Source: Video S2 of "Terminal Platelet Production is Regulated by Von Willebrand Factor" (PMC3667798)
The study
The authors isolate washed platelets from mouse or human blood, perfuse them at a high shear rate through microfluidic channels coated with von Willebrand factor (VWF), and compare normal with VWF-deficient blood to study the last stages of platelet production.

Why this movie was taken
It is the Vwf+/+ (wild-type) mouse example, according to its caption; a companion movie shows Vwf-/- platelets. Platelets are perfused over immobilised murine VWF at 1800 per second. One fixed field is seen at 40X in greyscale transmitted light, with no fluorescent marker. The cells include discoid platelets and proplatelets, which the paper describes as elongated, dumbbell-shaped or multibodied. The arrowhead and arrow were added by the authors; the arrowhead marks a proplatelet they follow. The printed clock runs from 0:15:00 to 0:24:29 (h:min:s). The paper gives recording at 0.25 image/s and accelerated playback; the exact interval between movie frames is unsure. Scale bar 20 µm.

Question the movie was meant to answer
How do platelets and proplatelets on a VWF surface under high shear move, and does their shape change over time?

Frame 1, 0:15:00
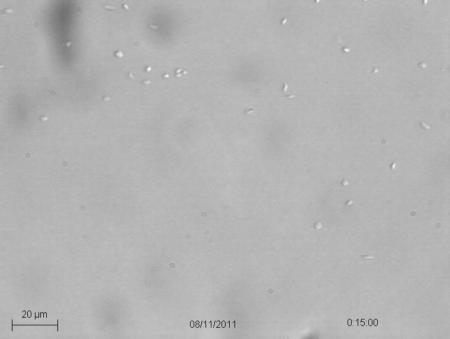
Washed mouse platelets are being held against fast flow by immobilised murine VWF. From other work, the platelet receptor GPIbα binds the VWF A1 domain, which shear helps expose. These bonds form and break quickly, so a captured cell tends to roll or slide downstream, and it arrests more firmly only if integrin αIIbβ3 becomes activated. At 1800 per second, each tether also transmits drag to the membrane and the cytoskeleton beneath it.

Some of the cells should be proplatelets, megakaryocyte fragments that have not yet finished dividing into single platelets. Their elongated or dumbbell shape is known to rest on microtubule bundles linking the swellings. The experiment asks whether pulling such cells along VWF changes their shape, perhaps completing platelet release, and these wild-type cells also carry their own VWF in α-granules.

At 15 minutes the surface is sparsely occupied, with no thrombus. Most cells are compact and about 2–4 µm across, as expected for single platelets, while a few are rods of around 5 µm, which could be proplatelets or discoid platelets seen edge-on. One tight group of three or so bodies may be a multibodied proplatelet or simply neighbouring platelets; moving together would favour the first. A single frame cannot show who is translocating.

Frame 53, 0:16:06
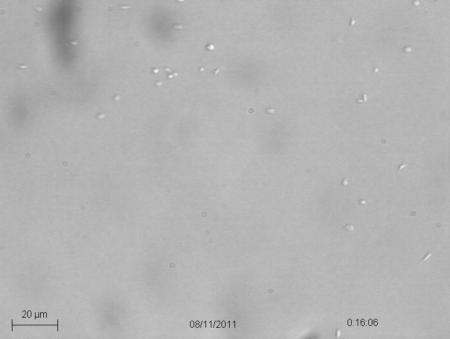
The platelets are translocating on VWF, all in one direction, which sets the flow axis. The fastest, such as the bright compact cell, cover about 40 µm in 66 s (0.6 µm/s), while others creep a few µm and two barely move. Fluid about 1 µm above the wall should run near 1800 µm/s at this shear, so bond turnover must set their pace, probably GPIbα–A1 bonds breaking behind as new ones form ahead. The uneven speeds suggest differing numbers of tethers, and nothing visibly spreads or builds a thrombus.

One 5–6 µm rod travels about 26 µm, lying along the flow, then tilting one way and later the other. It could be flipping end over end or pivoting on a tether. Two other cells draw about 10 µm apart, then close up and continue together.

The tight group first strings out, then splits: two bodies stay behind while the leading bodies move on and separate. That favours neighbouring platelets, although proplatelet separation remains possible because thin bridges would be hard to resolve.

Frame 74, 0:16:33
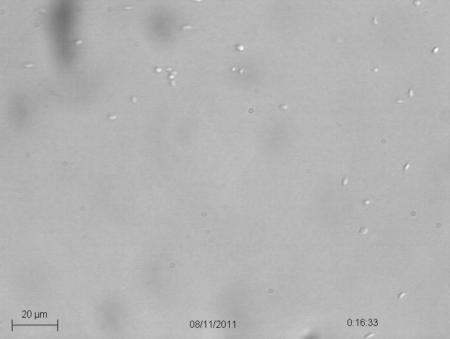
Single platelets keep stepping downstream as VWF bonds turn over, and one now shows this as stop and go. A newly captured cell, low in the field, creeps about 3 µm in 12 s, jumps roughly 12 µm within 6 s, then slows again. Its tethers probably failed faster than they re-formed, although replacement by a second cell in the same lane is possible.

Two pairs deserve attention as possible proplatelets. In one, the bodies spread from about 6 to 11 µm apart, then close to 3–4 µm; in the other, the trailing body overtakes its partner. A thin flexible bridge or independently sliding platelets could explain either.

In the tight group, four bodies stay within about 1 µm while a fifth slides 6 µm to join them, again favouring neighbours. The long rod realigns with the flow and leaves the field. Other cells change outline as they tilt, so rotation suffices and remodelling is not yet shown.

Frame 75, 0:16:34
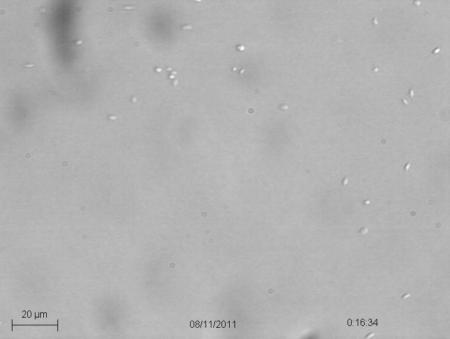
Over about one second, most platelets hold their place while a few take single steps, so bond turnover on VWF looks intermittent and specific to each cell. The clearest is the trailing cell of a downstream pair: it advances about 2.4 µm and swings from lying along the flow to a steep tilt, while its partner barely moves. A lone platelet low in the field also steps about 2 µm and turns closer to the flow axis, and the lowest body of the tight group pivots, shifting about 1 µm.

Step and rotation come together, as expected if a discoid platelet swings about a remaining GPIbα tether when others fail. Rigid rotation explains the changed outlines better than remodelling of the marginal microtubule band, which would probably be slower.

The pair closes from about 6 to 4.5 µm with no visible bridge. Because only one body moves, independent platelets are favoured, although a slack link is not excluded.

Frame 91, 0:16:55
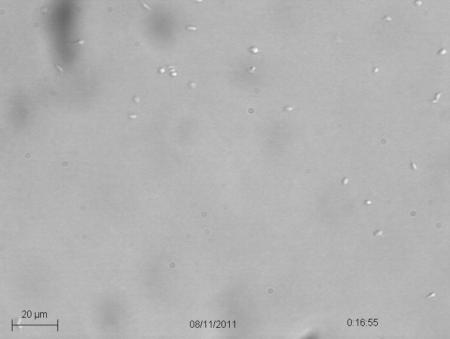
The downstream pair now moves as a linked proplatelet might, but its history argues for two platelets held by similar VWF tethers. Its bodies advance about 12 µm in 21 s and trade the lead, yet stay roughly 3–4.5 µm apart, ending as a tilted dumbbell. A short microtubule-supported bridge would let one end swing past while GPIbα–VWF tethers hold the other. However, the same two bodies were about 10 µm apart at 0:15:23–0:15:30 with no visible strand and closed up again by 0:15:45, so a repeated encounter is the simpler reading. No bridge is resolved.

The pair upstream of it varies more. Its front body stalls, its spacing rising from about 4 to 5.6 µm; then the rear one catches up until they nearly overlap. A flexible link or a chance encounter both fit.

In the tight group, one body slides almost 8 µm away while the other four advance only 1–2 µm. No strand is seen, again favouring neighbours with different tether strength.

A nearby rod becomes briefly compact, then elongated again within seconds. That reversal suggests a flipping disc rather than remodelling.

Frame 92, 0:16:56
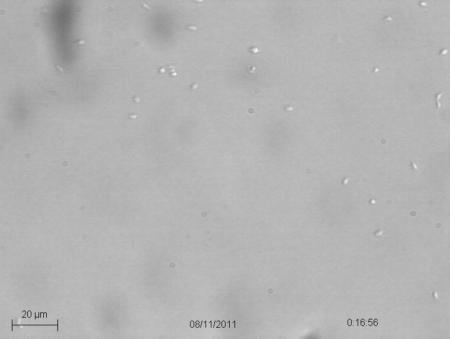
The downstream dumbbell swings on its VWF tethers, one end sweeping ahead while the other holds. Its trailing body moves about 2–2.5 µm downstream and outward while its partner advances only about 0.5 µm, so the pair turns nearly across the flow. The two ends now appear joined by a narrow waist, the best sign so far of a physical link, and the outline lengthens from roughly 5.5 to 6.5 µm with its middle bowed slightly upstream. In a proplatelet, GPIbα–VWF tethers on the held body would let drag swing and bend a flexible, probably microtubule-supported shaft this way. Two touching platelets could blur into the same outline, though, and these bodies had been about 10 µm apart earlier, so a waist seen this briefly does not establish a proplatelet. One second is also too short to show lasting remodelling.

Most platelets hold their place. Three single cells step about 2 µm, one rod pivoting steeply as it goes, while the straggler freed from the tight group moves only about 1 µm. The remaining group stays still, consistent with intermittent, cell-by-cell bond turnover.

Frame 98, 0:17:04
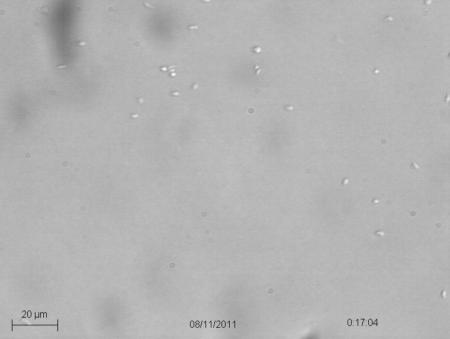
The dumbbell near the exit comes apart as it leaves, as two platelets on unequal VWF tethers would. One body swings ahead while the other holds, the waist is no longer resolved, and spacing grows from about 4 to at least 5.3 µm over 4 s; the held body then releases and follows over the next 3 s. GPIbα–VWF tethers on the rear body of a proplatelet could also let drag stretch a thin link, but these two had already parted and rejoined once, so no scission can be claimed.

A new platelet is captured beside the tight group at about 0:17:01 and then moves less than 1 µm, so its tethers form quickly and hold.

Near the bright compact cell, the pair that had nearly overlapped by 0:16:55 advances about 2 µm and turns from a ring-like outline to two lobes across the flow. These bodies were about 11 µm apart at 0:16:14, so two platelets lying together explain the outline better than a proplatelet or one turning disc. Most others advance 0–2 µm.

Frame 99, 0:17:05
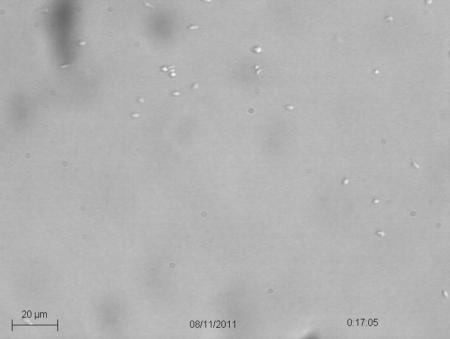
Most platelets hold their positions over this second, so their VWF tethers are resisting drag for now, with only a few cells slipping. The clearest slip is a thin rod near the upstream side, which advances about 1.2 µm while keeping its length and its alignment close to the flow. That suggests sliding, with GPIbα–A1 bonds turning over without the cell flipping. A nearby compact platelet creeps only about 0.5 µm.

At the downstream margin, one cell shifts about 1 µm and goes from nearly crosswise to tilted, probably pivoting on a remaining tether. The last body of the former dumbbell is no longer in the field. It needed only a small step to leave or could have detached, so its fate is unknown.

The two-lobed outline beside the bright compact platelet barely moves and keeps both lobes, as two platelets that met and are now held by their own tethers would; a thin link between them cannot be excluded. The tight group also stays put, and no cell shows lasting remodelling.

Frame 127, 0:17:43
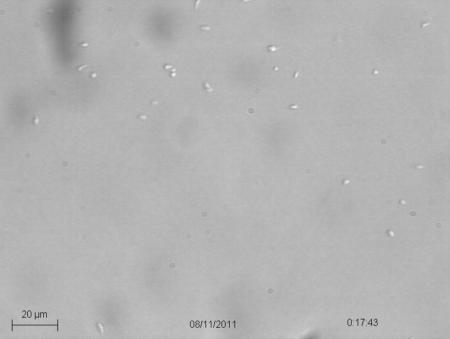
The platelets continue to translocate on VWF while a few remain held, and the two-lobed pair beside the bright compact platelet comes apart. Its bodies are still together at 0:17:17 but lie about 5–6 µm apart by 0:17:24. The rod-shaped body then slides ahead, to roughly 13 µm at 0:17:36, while its round partner stays put. The round body then advances about 4 µm, narrowing the gap to 9 µm. Differing GPIbα–VWF tethering would let drag separate them. Because the same two bodies had come together from about 11 µm apart before 0:16:55, this is probably the end of an encounter rather than proplatelet scission, and no bridge is seen.

A second pair repeats the first half of that story: two platelets 9 µm apart converge, the rear one catching up, into a similar two-lobed outline.

Elsewhere, a long rod near the low upstream edge travels about 30 µm and turns from along the flow to steeply across it without clear lengthening, probably by pivoting. Two lone platelets stay fixed for all 38 s, so their adhesion is firmer, perhaps through more tethers or activated αIIbβ3.

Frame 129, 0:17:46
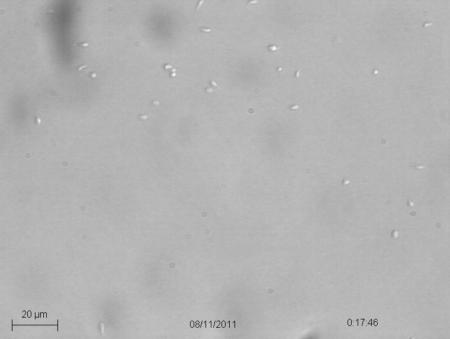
The platelets keep slipping step by step on VWF, and the converged pair now rearranges as unequally tethered cells would. One body starts slightly behind its partner, draws level within about a second, then slides ahead over the next two, advancing about 3 µm in all while the other holds. Their spacing goes from roughly 2.5 to 2 to 3.4 µm, and a gap opens between them. Drag probably broke GPIbα–A1 bonds under the moving body faster than under its partner. Having met from 9 µm apart, they are more likely neighbouring platelets than a dividing proplatelet, although a thin flexible link cannot be excluded.

Near the downstream side, one compact platelet steps about 3.5 µm, and a larger one about 2 µm while turning from oblique to crosswise. The long rod by the lower edge also swings fully across the flow with little displacement or lengthening, which favours pivoting on a tether. The tight group and a lone platelet stay fixed, so their bonds outlast the load.

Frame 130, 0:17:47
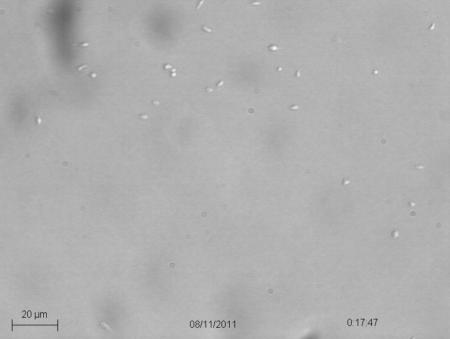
The front body of the pair that met earlier keeps pulling away from its partner, as expected when independent cells lose VWF tethers at different times. It advances about 2.6 µm while the rear body stays put, so spacing grows from roughly 3.4 to 5.4 µm. It also reverses its tilt relative to the flow without drawing out a visible strand, which suggests a platelet pivoting freely rather than being hauled by a shared shaft. This further favours neighbouring platelets over a dividing proplatelet, although a very thin link could be missed.

The long rod at the low edge swings from crosswise to oblique at roughly constant length, about 5.5–6 µm, consistent with rotation around a GPIbα–VWF attachment. A platelet near the downstream exit does the opposite, stepping about 2.5 µm as it turns from nearly along the flow to steeply across it. The tight group and most other cells stay fixed, so bond failure remains local to individual cells, and no lasting remodelling is shown.

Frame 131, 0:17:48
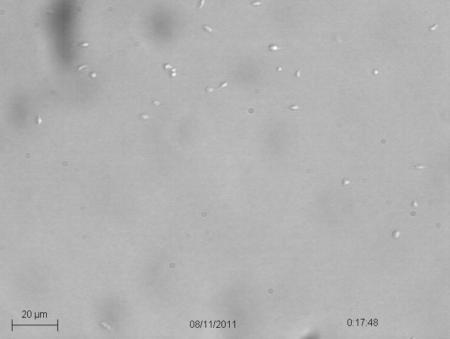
The front body of the pair that met earlier is now probably being stretched by drag against an attachment behind it. It advances about 1.7 µm while its partner stays put, widening the spacing from roughly 5.5 to 6.3 µm, and it gains a tapered tail pointing back toward the partner, so its outline lengthens from about 4 to 5 µm. A rigid disc turning more edge-on could add length, but would not readily give a one-sided taper. In other work, platelets on VWF pull thin membrane tethers from GPIbα–A1 bonds, which would fit. A link to the rear body would fit too, so my last note leaned too far toward free, independent platelets. The tail does not clearly reach the partner, and one second cannot show lasting remodelling.

Near the downstream exit, one platelet swings from steep to oblique almost in place, while another steps about 1 µm and turns crosswise. The tight group and most other cells hold.

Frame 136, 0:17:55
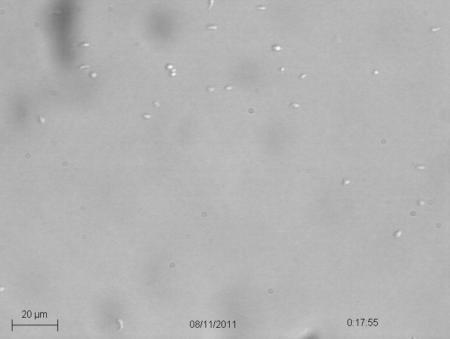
The front body of the separating pair loses its tapered tail, so its stretch was reversible rather than lasting remodelling. The tail probably recoiled when a trailing membrane tether or GPIbα–A1 attachment gave way, although rotation of the body could add to the change. The front body advances about 2.5 µm, becomes compact and aligns with the flow, while its partner creeps less than 1 µm. Their spacing reaches about 7.6 µm with no visible strand. This favours two independent platelets, but a broken thin bridge cannot be ruled out.

The long rod at the low edge shows stop-and-go translocation: it holds, jumps roughly 4 µm while swinging steeply across the flow between 0:17:50 and 0:17:51, then creeps about 2 µm more. Pivoting on new or surviving tethers fits. Two platelets farther downstream instead turn from crosswise toward the flow as they step 2–3 µm. A new cell appears at the upstream edge, while the tight group stays essentially anchored.

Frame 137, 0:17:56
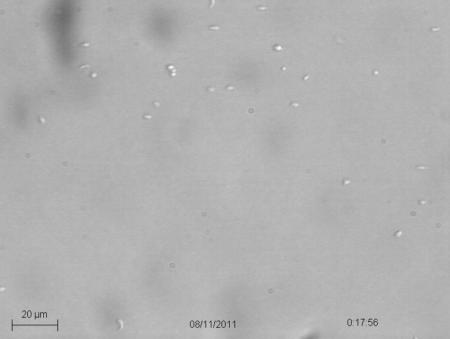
Most platelets stay held by their VWF tethers over this second, with bond failure limited to a few cells. The front body of the separating pair creeps only about 0.6 µm while its partner holds, so spacing rises to just over 8 µm. The front body stays compact and no tail reappears, which fits the earlier stretch having been released, although a thin link could still be missed.

The clearest slip is by a platelet downstream of the bright compact cell, which moves about 1.4 µm and turns from oblique to steep, probably swinging around a surviving GPIbα–A1 attachment. Its small neighbour steps just under 1 µm.

Near the downstream exit, a thin rod extends from roughly 4 to 5 µm along the flow, its rear end nearly fixed. Drag against a rear tether could stretch it, but a disc turning edge-on could look the same, so remodelling is not shown. The tight group and the long rod at the low edge stay anchored.

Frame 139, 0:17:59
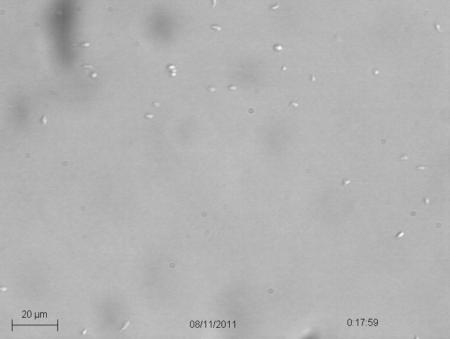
Platelets slip a few at a time on VWF over these three seconds, and most that slip also swing round, as expected when some GPIbα–A1 bonds break and a survivor acts as a pivot. The fastest, at the field's edge upstream of the bright compact cell, moves about 6 µm while turning from along the flow to oblique. The platelet downstream of the bright cell advances roughly 2.5 µm, then only 1 µm more, ending crosswise.

The long rod at the low edge stays bowed until 0:17:58, then becomes straighter and oblique, advancing about 2 µm at similar length. A flexible shaft, possibly a proplatelet's, could recoil this way when a tether fails, but a rotating disc could look similar.

Two cells newly appear at 0:17:59, one near this rod and one near the exit, probably fresh captures from the flow. The separating pair reaches about 9 µm with no visible strand, while the tight group holds and the thin rod near the exit shows no further lengthening.

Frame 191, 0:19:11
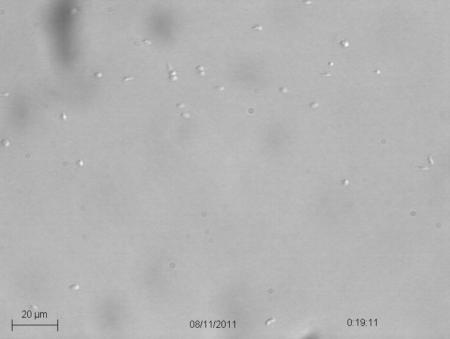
Platelets translocate on VWF in long pauses broken by jumps, and the tight group, anchored until now, partly disperses. One body leaves after about 0:18:22, a second follows and catches it, and by 0:19:11 they form a two-lobed outline about 12 µm downstream. A cell arriving from upstream appears to join those left behind. Such exchange suggests a loose cluster of neighbouring platelets, perhaps on a VWF-rich patch, and shows again that chance meetings can mimic a proplatelet.

The separating pair reaches about 28 µm: its front body jumps roughly 10 µm between 0:18:47 and 0:18:58, while the rear creeps 3 µm in total. With no visible strand, they now behave as independent cells.

The bright compact cell creeps about 7 µm in 36 s, jumps 19 µm within 12 s, then slows without clear elongation. This fits nearly complete loss, then renewal, of GPIbα–A1 bonds. A low-field newcomer instead slows from about 1.1 to 0.2 µm/s, probably gaining tethers. Two lone platelets remain essentially fixed.

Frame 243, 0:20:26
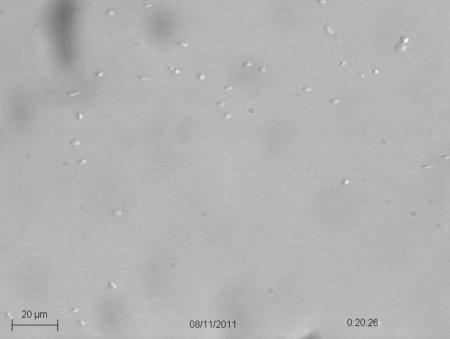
Stop-and-go translocation on VWF continues, and two platelets show how like a linked cell neighbours can look. Two bodies lying across the flow, mid-field, travel about 18 µm downstream in 75 s with spacing only between roughly 5 and 7 µm, as a proplatelet tethered at both swellings might. However, they were nearly 29 µm apart at 0:15:00 and closed up because the rear one translocated faster, so similar GPIbα–VWF bond turnover probably keeps them together.

The two bodies that left the tight group spread to about 10 µm, then close to 7 µm as the rear one jumps, which also favours independent platelets. Another round cell leaves the cluster at about 0:19:19; it is the one that arrived from upstream near 0:18:58, so its stay lasted only about 20 s.

The bright compact cell creeps about 5 µm in 37 s, then covers over 20 µm in the next 38 s. A rounder, larger body, about 5 µm across, appears just ahead of it by 0:20:12, and the bright cell then passes it while staying close. A capture from flow is likely, rather than growth. Three lone platelets barely move, probably through more durable adhesion.

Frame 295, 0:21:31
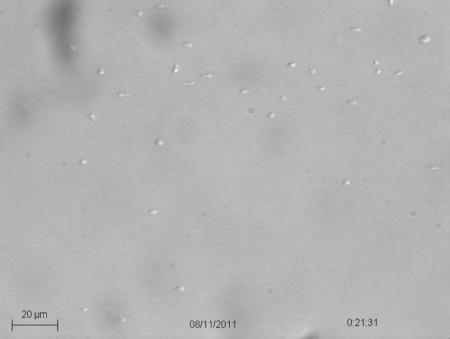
The cell the authors point to with their arrowhead at 0:20:54, a presumptive proplatelet just downstream of the tight group, changes shape and keeps the change. Round and about 3.5 µm across since it left the group, it stretches along the flow into a faintly two-lobed outline of about 5 µm at 0:20:33–0:20:42, then holds that form to 0:21:31 while almost fixed. Drag against GPIbα–VWF tethers at one end may be drawing it out; a microtubule rearrangement of the kind proposed for preplatelets turning into barbells is another possibility. A disc now held edge-on remains possible, and no division is seen.

A thin rod shows flexibility more directly. It bows crosswise on reaching the tight group (0:20:30–0:20:42), straightens, curves again around the group's edge by 0:21:00, then leaves straight by 0:21:18. A rigid disc should not curve this way, so its shaft probably bends against contacts and tethers.

A rod near the upstream side moves about 22 µm, swings steeply, then settles along the flow as a 6 µm dumbbell. The mid-field pair spreads to 9 µm and the bright cell leaves its rounder neighbour, as separate cells would.

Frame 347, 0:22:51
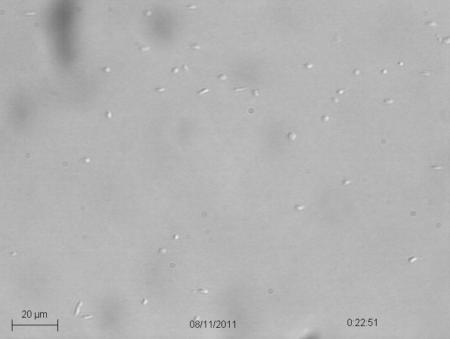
The marked cell gives up its elongated form, so its lengthening was reversible. A thin rod reaches its rear by 0:21:41, hooks around it as a V, and slides past by about 0:22:00; as it passes, the marked cell goes from two lobes and about 5 µm to a single compact body of about 4 µm, and stays compact to 0:22:51 while creeping downstream. Contact may have released the GPIbα–VWF tether that drag was pulling against, or turned the cell; the coincidence does not tell which.

The rods translocate, pivot and bend without dividing. The thin rod curves against the marked cell and bows again near 0:22:16, still about 6 µm long. The upstream dumbbell travels about 34 µm, tilts steeply, reverses its tilt and ends oblique as one body of roughly 5–6 µm. A newly arrived rod near the low upstream edge keeps about 6.5–7 µm whether crosswise or along the flow, so a disc seen edge-on is unlikely; probably a microtubule-supported shaft resists drag while tethers act as pivots.

A rounder platelet moves about 58 µm in uneven steps, while a lone platelet stays fixed, so tether durability still varies.

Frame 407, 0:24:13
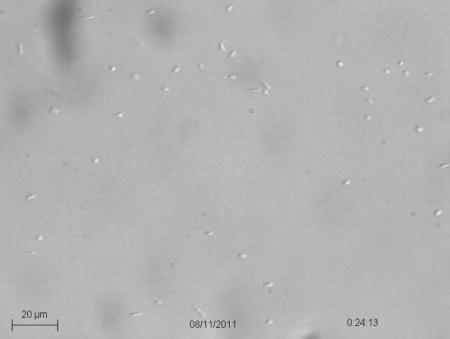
The marked cell, compact since about 0:22:00, now leaves a small body behind it, the first sign that it may be dividing or paying out a tethered tail. As it creeps downstream, a faint second body becomes visible at its former rear edge around 0:24:00–0:24:03. By 0:24:13 this body lies about 4 µm behind the main one, stays put, and is where the authors' arrow points at 0:24:11. GPIbα–VWF tethers holding the rear while drag moves the front would do this; a separate fragment uncovered as the cell moves off is also possible. No scission is resolved.

The clearest rod, near the low edge, bends repeatedly as it travels about 52 µm. It meets a shorter rod end to end around 0:23:22 and pulls ahead, kinks into a V at 0:23:25–0:23:31, straightens, bows into an arc at 0:23:57–0:24:10, and is straight by 0:24:13, still roughly 7 µm. Drag probably flexes its microtubule-supported shaft around GPIbα–A1 attachments.

The former upstream dumbbell joins the thin rod and a compact cell, making a V by 0:23:54, by encounter rather than branching. A large round cell slows from about 1 µm/s to a near halt, probably gaining tethers, while another speeds up from about 0.4 to over 1 µm/s.

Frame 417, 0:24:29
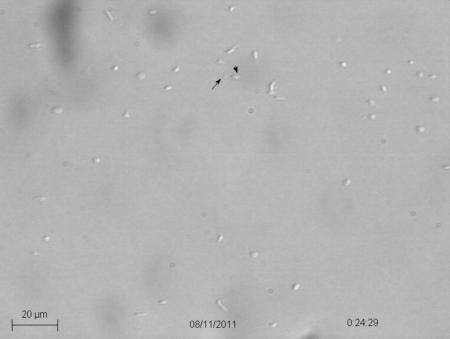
The marked cell is being drawn away from a rear body that stays behind, as expected if VWF tethers hold the rear while drag pulls the front. Between 0:24:13 and 0:24:29 the main body creeps about 1.1 µm but the small rear body moves less than 0.5 µm, so their centres part from about 3.9 to 4.6 µm and the whole outline lengthens. The authors mark the main body with the arrowhead and point the arrow at the rear body. A proplatelet separating into a larger and a smaller piece fits, and so does a membrane tail pulled from GPIbα–A1 bonds. The gap shows no resolved bridge, but a thin one could be missed and the film ends here, so completed scission is not shown.

Nearby, the thin rod in the V swings nearly crosswise by 0:24:21, realigns with the flow below its neighbours, then slides out ahead. This supports encounter rather than branching.

The long rod at the low edge advances about 10 µm, curves strongly around 0:24:26 and straightens by 0:24:29, again suggesting a flexible, probably microtubule-supported shaft pivoting on VWF tethers. Two elongated cells upstream of the V also rotate while translocating, one about 10 µm and its partner only 3–4 µm.

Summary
Immobilised VWF catches platelets from fast flow and releases them bond by bond. From other work, platelet GPIbα binds the VWF A1 domain through bonds whose lifetimes set the pace of translocation (PMC5021522), so drag moves a captured cell whenever tethers fail faster than they re-form. That explains the stop-and-go movement here: the bright compact cell crept about 7 µm in 36 s, then jumped 19 µm within 12 s (before 0:19:11). Cells often swung as they stepped, probably around a surviving tether. One lone platelet stayed almost fixed from 0:15:00 to 0:24:29. More cells occupied the field by the end, yet no thrombus formed.

Most proplatelet-like pairs were encounters. One mid-field pair that kept 5–7 µm apart had started nearly 29 µm apart, and others met from 9–11 µm and later separated. Rods of 5–7 µm, the better proplatelet candidates, travelled tens of µm while pivoting and bending. The arrowhead-marked cell changed twice: it stretched from about 3.5 to 5 µm at 0:20:33–0:20:42, returned to a compact form around 0:22:00 as a rod slid past, then left a small rear body behind it from about 0:24:00.

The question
The movie answers the question partly. Movement is clear: single platelets and elongated cells translocate downstream intermittently, each at its own pace, often rotating (compare 0:15:00, 0:16:56, 0:17:47 and 0:19:11). Shape does change in some cells. Two rods curve and straighten repeatedly (0:20:30–0:21:18 and 0:23:25–0:24:29), which a rigid turning disc would not do, and the marked cell's elongation lasted over a minute before reversing. At the end its main body crept away from a nearly fixed rear body, their centres parting from about 3.9 to 4.6 µm between 0:24:13 and 0:24:29. That is how proplatelet division under drag could look, but a pulled membrane tail fits too and completed scission is not seen. The companion Vwf-/- film shows more cells and a larger share of outlines longer than 7 µm (about 13% against 5%), although one field each, and more touching cells there, cannot establish what VWF does.

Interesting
1. One platelet stays nearly fixed for over nine minutes while others pass. It may have activated αIIbβ3 or sit on denser VWF. I am confident of the arrest, not its cause. An αIIbβ3 blocker, calcium imaging and labelled VWF could separate these.

2. The long rod kinks, bows and recoils within seconds yet returns to about 7 µm. This suggests an elastic shaft whose bending might report microtubule stiffness. I am fairly confident that it bends, less so of what sets its stiffness. Tubulin imaging with a microtubule-depolymerising drug, at matched shear, would test this.

3. The marked cell shortened just as another rod slid along it, and its rear body later stayed put while its front moved. Contact may have freed a tether, and a firmly held rear may be what lets drag pull a proplatelet apart. I have low confidence in either link. Membrane and tubulin labelling at higher magnification would show whether a bridge persists and when it breaks.

